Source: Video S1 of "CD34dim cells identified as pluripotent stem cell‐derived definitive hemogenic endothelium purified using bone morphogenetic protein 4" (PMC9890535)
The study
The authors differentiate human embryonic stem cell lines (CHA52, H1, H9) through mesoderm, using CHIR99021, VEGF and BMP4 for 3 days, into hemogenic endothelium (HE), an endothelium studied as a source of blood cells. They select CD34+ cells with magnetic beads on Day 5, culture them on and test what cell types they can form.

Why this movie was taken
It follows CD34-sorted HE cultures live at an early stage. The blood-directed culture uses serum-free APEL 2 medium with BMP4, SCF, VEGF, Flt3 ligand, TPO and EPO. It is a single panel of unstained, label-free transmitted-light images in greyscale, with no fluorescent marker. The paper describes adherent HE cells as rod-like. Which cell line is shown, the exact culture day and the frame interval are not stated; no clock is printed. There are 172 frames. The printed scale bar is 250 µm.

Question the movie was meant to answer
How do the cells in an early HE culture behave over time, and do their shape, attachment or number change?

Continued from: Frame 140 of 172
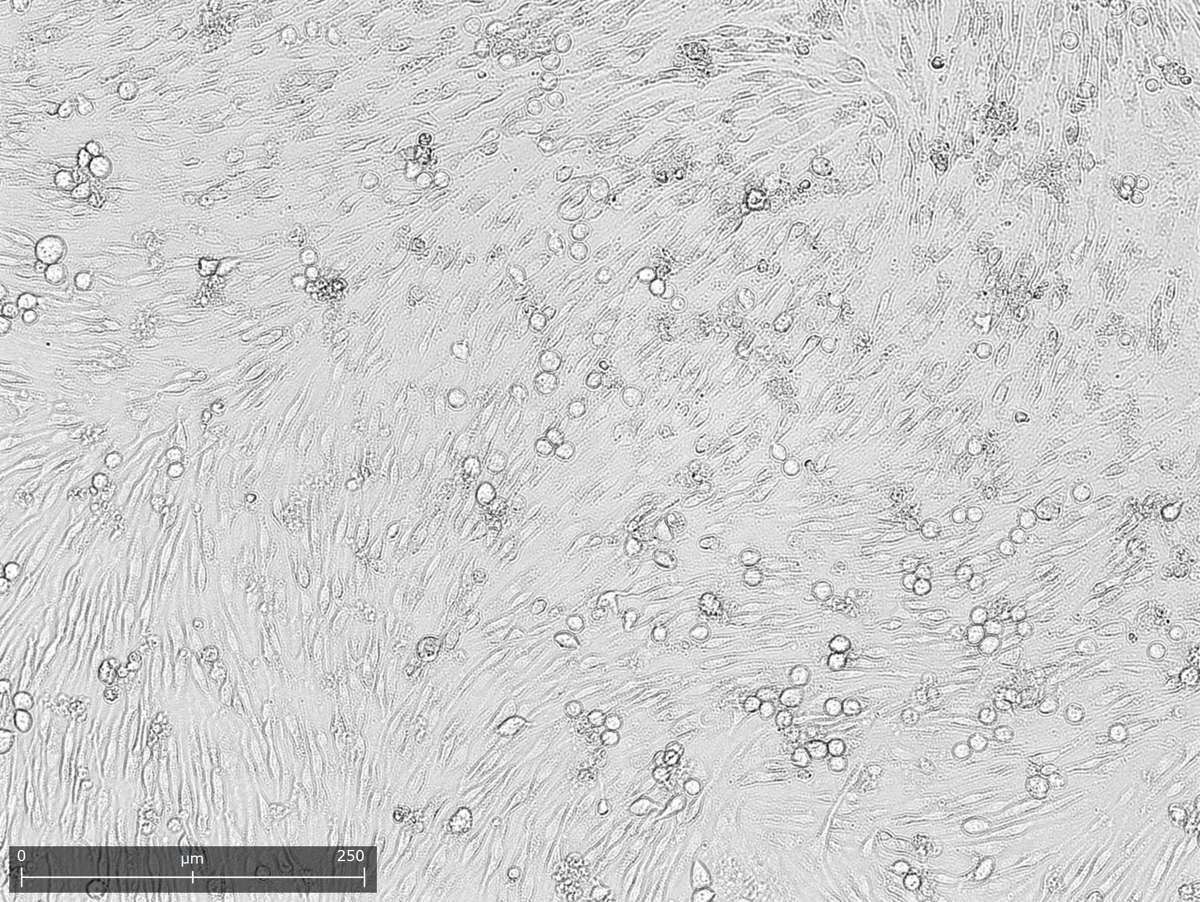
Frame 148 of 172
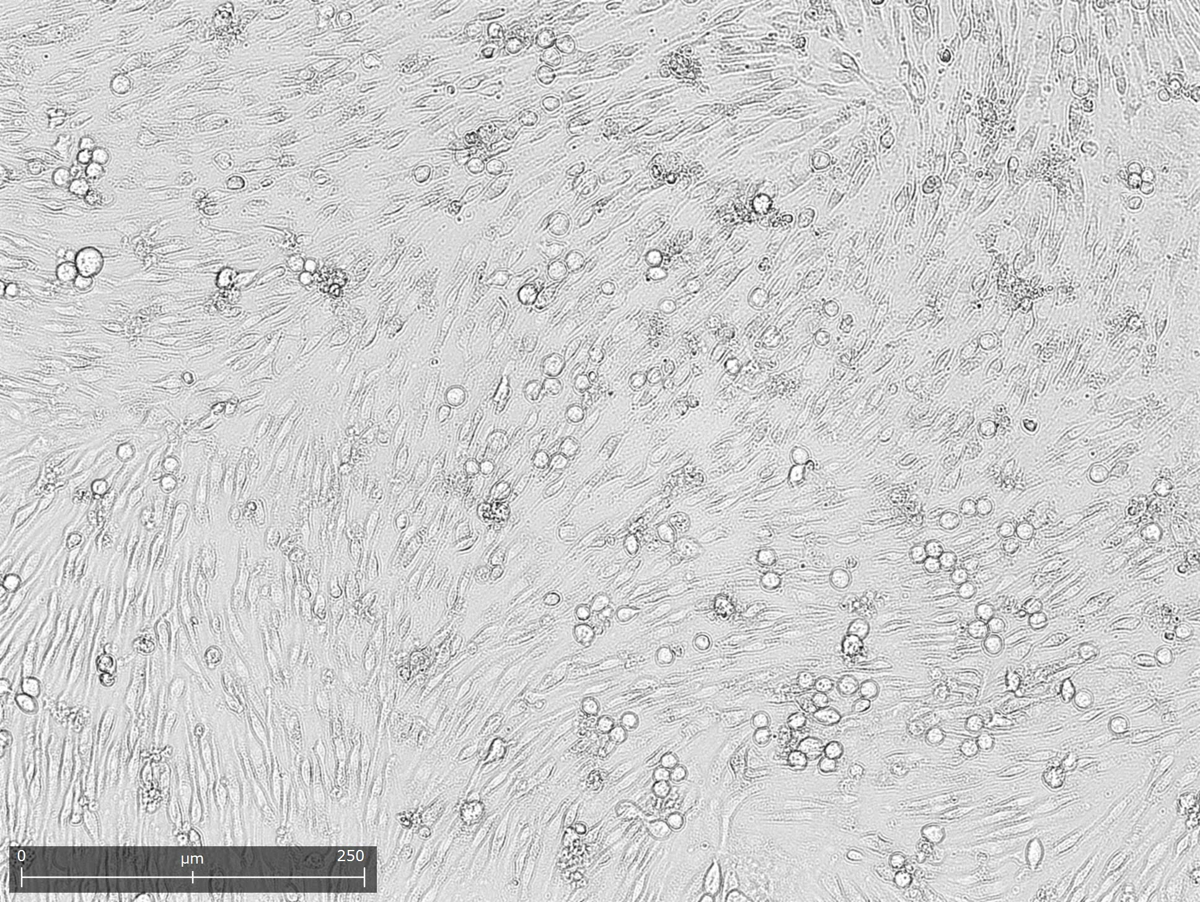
The round cells mainly move and reshape over this interval, with likely further growth. Just left of centre, a nearly round cell becomes teardrop-shaped, then star-shaped, and ends narrow and drawn out among the spindles. That is probably protrusive crawling, but if the shape lasts it could mean respreading, which I have not yet seen. Above it, a large dark-rimmed sphere appears late where a pointed and a round cell lay close. One may be rounding for mitosis, though overlap is possible.

In the upper-left cluster, two smaller touching cells replace a large one, so division is likely, but crowding prevents a clear view of it. The cell left of centre that kept its hold on a clump shifts around it and ends over it, so uptake remains unresolved.

The giant sphere moves roughly 30 µm with attached neighbours, still undivided. Polyploidy, failed cytokinesis or swelling could explain its size; no marker separates them. The spindle layer stays aligned, with no traceable release.

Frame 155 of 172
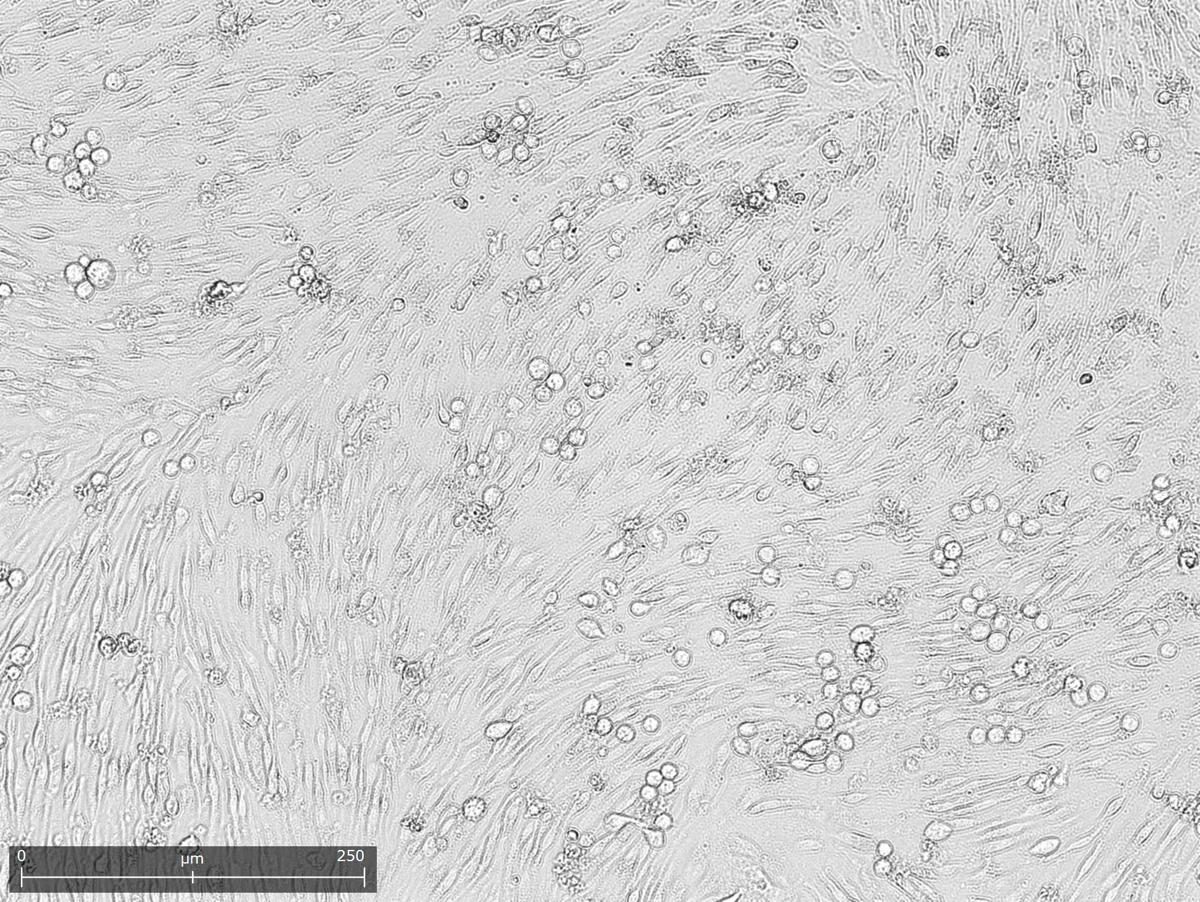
The weakly attached cells keep cycling, and the large dark-rimmed sphere left of the upper centre now looks like a true mitotic cell. Smaller touching cells take its place almost at once and then turn irregular and pointed, so daughters probably resume crawling soon after division. On the clump above and right of centre, another large sphere stays single for about half the interval, then becomes two smaller round cells beside the debris, a further likely division in contact with dying material.

The narrow cell left of centre that I considered possibly respreading appears round early on, then becomes irregular and star-shaped again, so its elongation was probably a passing crawling state, though crowding makes its later identity uncertain.

Round cells gather around granular material left of the upper centre, while the lower-right group opens into a string, showing that contacts remain loose. The giant sphere stays undivided. The spindle layer stays aligned, with no traceable release.

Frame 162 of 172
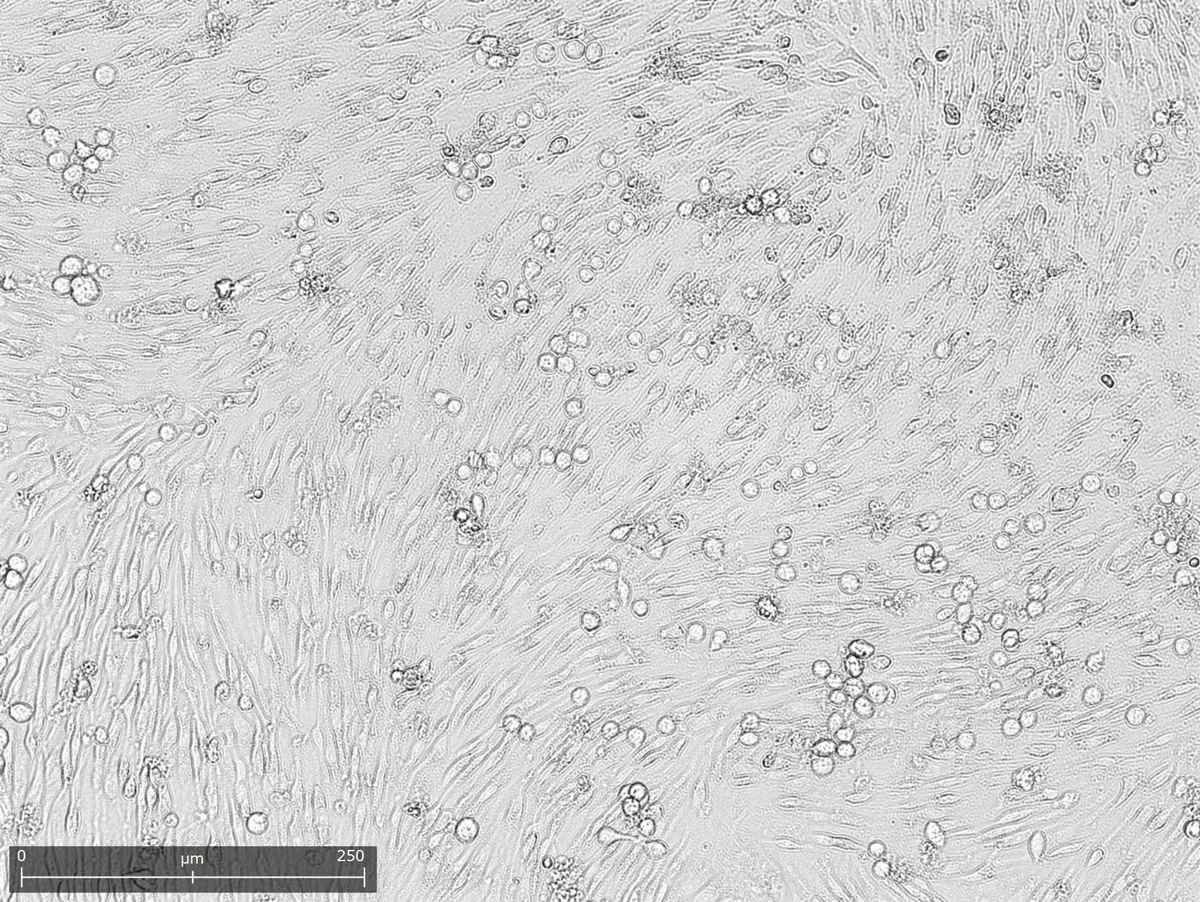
The weakly attached cells are still cycling, and another apparently motile cell divides. Below and left of the centre, an isolated dark-rimmed cell that had been lens-shaped is oval at first and becomes round. Midway its outline pinches to a figure of eight, and two touching round cells follow. The pinched stage is what cytokinesis should look like, and the order again fits loss of elongation before mitosis. Just left of the upper centre, the largest member of a trio stays whole at first, then the group becomes a compact four by mid-interval and holds that number. Division is likelier than an arrival.

Other groups mainly rearrange. The trio left of centre opens into a row with a fourth cell, probably a neighbour joining. Near the granular clump below that row, a round cell draws out into a teardrop and stays elongated, consistent with crawling.

The giant sphere changes position among its attached neighbours without dividing. The spindle layer stays aligned, with no traceable release, so the visible gains still come mostly from cells already rounded or loosely attached.

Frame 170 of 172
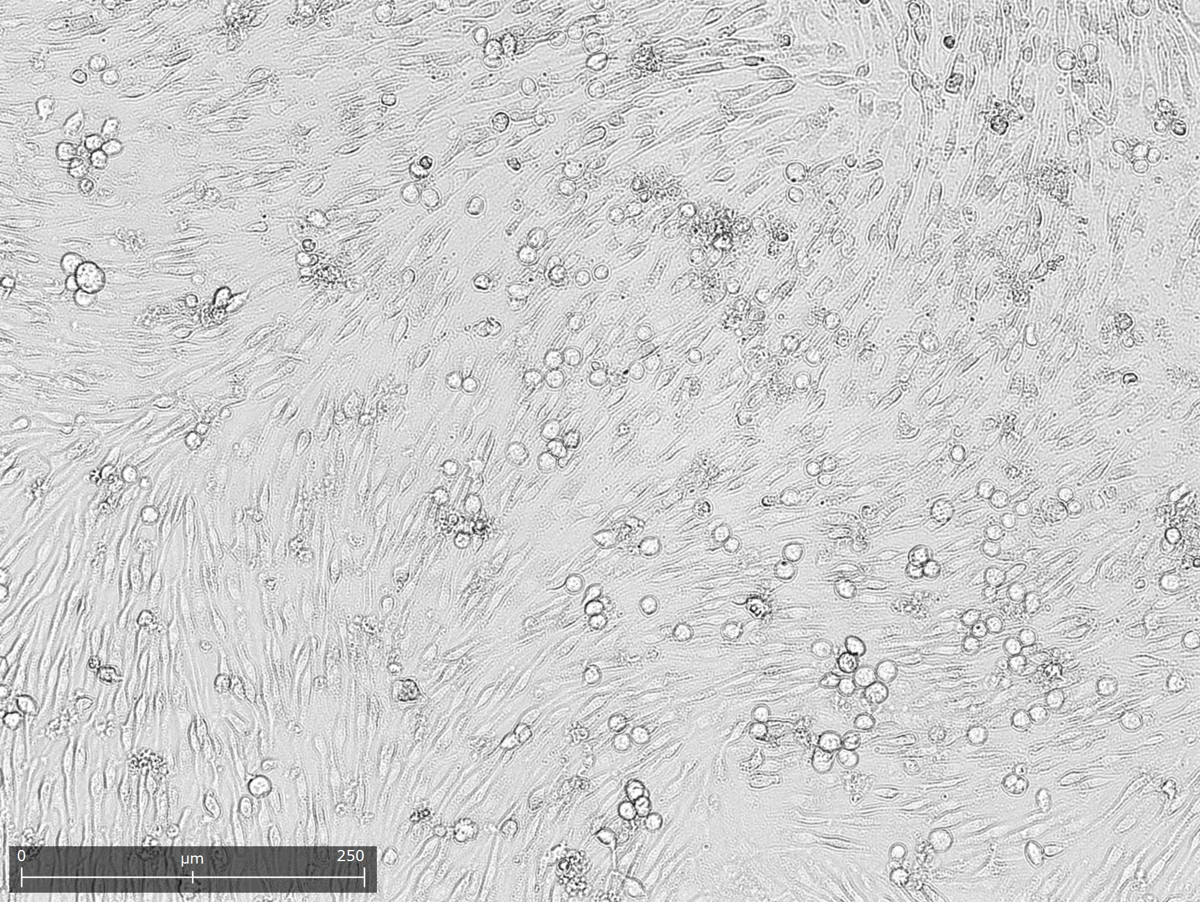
The weakly attached cells mostly regroup and crawl here, with little clear new growth. Near the centre, a lone round cell approaches a trio and by the end has joined it in a compact set of four, so this cluster grows by arrival, not division. At lower right, the long chain separates into an upper and a lower cluster, again showing weak contacts. In the upper-left cluster, several round cells become pointed, consistent with renewed protrusion.

Above and right of centre, round cells become partly hidden in a gathering granular clump that shifts roughly 30 µm; they may be hauling it, but uptake remains unresolved. At the bottom, a pear-shaped cell trails a thin process to a small bulb, resembling the earlier tether. The giant sphere stays undivided.

The spindle layer remains aligned and attached. Near the movie's end, the evidence favours expansion and motility of already rounded cells; it neither shows their release from endothelium nor establishes blood identity.

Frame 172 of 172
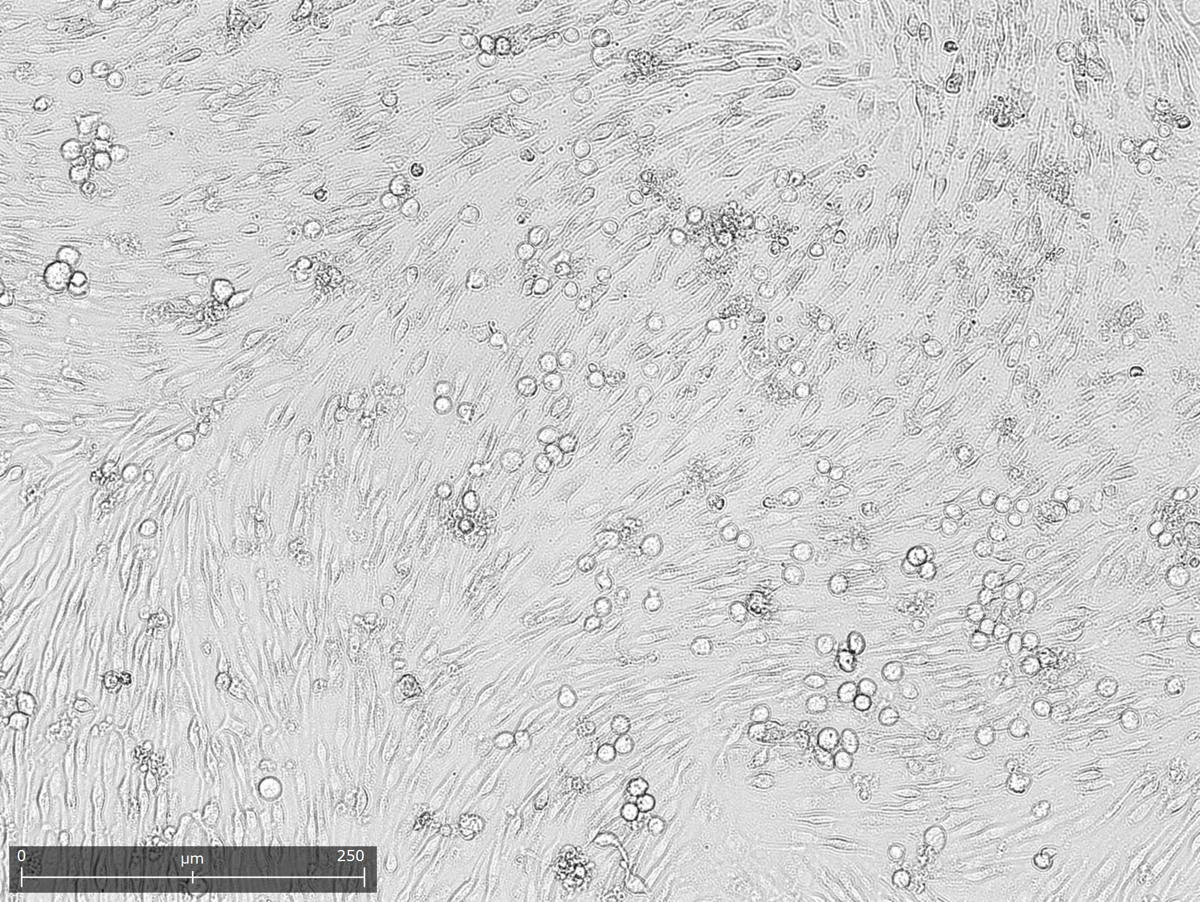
The weakly attached cells end the movie still reshaping and changing partners, with no clear division in this short interval. In the upper-left cluster, cells that had been pointed mostly pull in and pack round their granular centre, so that protrusion was brief. Left of centre, a close pair turns from side by side to end to end and then gains a third cell, probably an arrival because the pair stays intact. To the upper left, a trio moves away from a dense dark body that one member had been touching, a hold that ends without uptake. Round cells also reappear at the edge of the clump above and right of centre, so they were overlapped rather than lost.

The giant sphere shifts about 20–25 µm, still undivided. The spindle layer stays attached and aligned. Overall, shape and contacts changed mainly among the round cells, whose number probably rose by their own division; their origin from endothelium and blood identity would need lineage tracing and markers such as RUNX1, CD43 or CD45.

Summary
The culture works as two compartments: an anchored layer of aligned spindle cells, and weakly attached round cells that crawl, regroup and divide above it. Both are present at frame 1. No frame interval is given, so times are frame numbers. By frame 3, some round cells reshape, showing that they are alive and probably using actin-driven protrusion. One-to-two changes recur from frame 16 onward, and by frames 24–25 two members of one group split in a single step. The clearest cleavages are at frames 50–51, when a line crosses the cell, and 159, when the outline pinches. One pair born at frame 24 divides at frames 116–118, so that cell cycle took about 92–94 frames and the sisters kept step. From frames 103–126, pointed cells round up before dividing, so crawling and mitosis probably alternate in the same cells. The spindle layer keeps its stream directions throughout, although its texture keeps changing, as if individual cells slide and reshape within it. SCF, TPO and related factors could sustain blood-progenitor growth, but the movie tests neither their effect nor the cells' identity.

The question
The movie answers this partly. Round cells change shape and contacts repeatedly (frames 1–3, 59–69, 140–172). Their number roughly doubles or more between frame 10 and frame 172, rising steadily, and division is the main visible source (best at 24–25, 50–51, 105–106, 116–118 and 159). The counts are approximate: debris can mimic a cell, cells cross the field edge, and a focus change makes frame 1 a poor baseline. The spindle layer stays attached and aligned, and no round cell can be traced leaving it. Because round cells already exist at frame 1, their origin is unseen. Endothelial-to-hematopoietic transition is therefore neither shown nor excluded, and blood identity remains untested.

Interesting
One left-edge cell, a sphere about 21 µm across, blebs at frame 96 and seems to split into about three cells. A sphere of the same size reappears in that group at frame 114 and stays undivided to frame 172. Incomplete division with re-fusion, as in a cell becoming polyploid, is my best guess; overlap is the alternative. Furrow regression is known in megakaryocytic cells (PMC3021501), and similar giant spheres appear among the many round cells of the same study's later culture movie. I am sure of the size and persistence, not the cause. A membrane and DNA label, with CD41 staining, would test it.

Round cells repeatedly hold, and probably haul, granular, apparently dying material, sometimes dividing beside it (frames 90–155). This could be sticky adhesion or early clearance by macrophage-like cells. I am fairly sure of the contact but unsure of uptake. A pH-sensitive dye on dying cells, annexin V and CD14 staining would test it.

Thin processes trail from round or pear-shaped cells (frames 111–140 and 170–172), perhaps retraction fibres or residual anchors to the layer. I am moderately sure they are cellular. Membrane and actin labels, integrin blocking and mosaic labelling of the spindle cells would test attachment and origin.

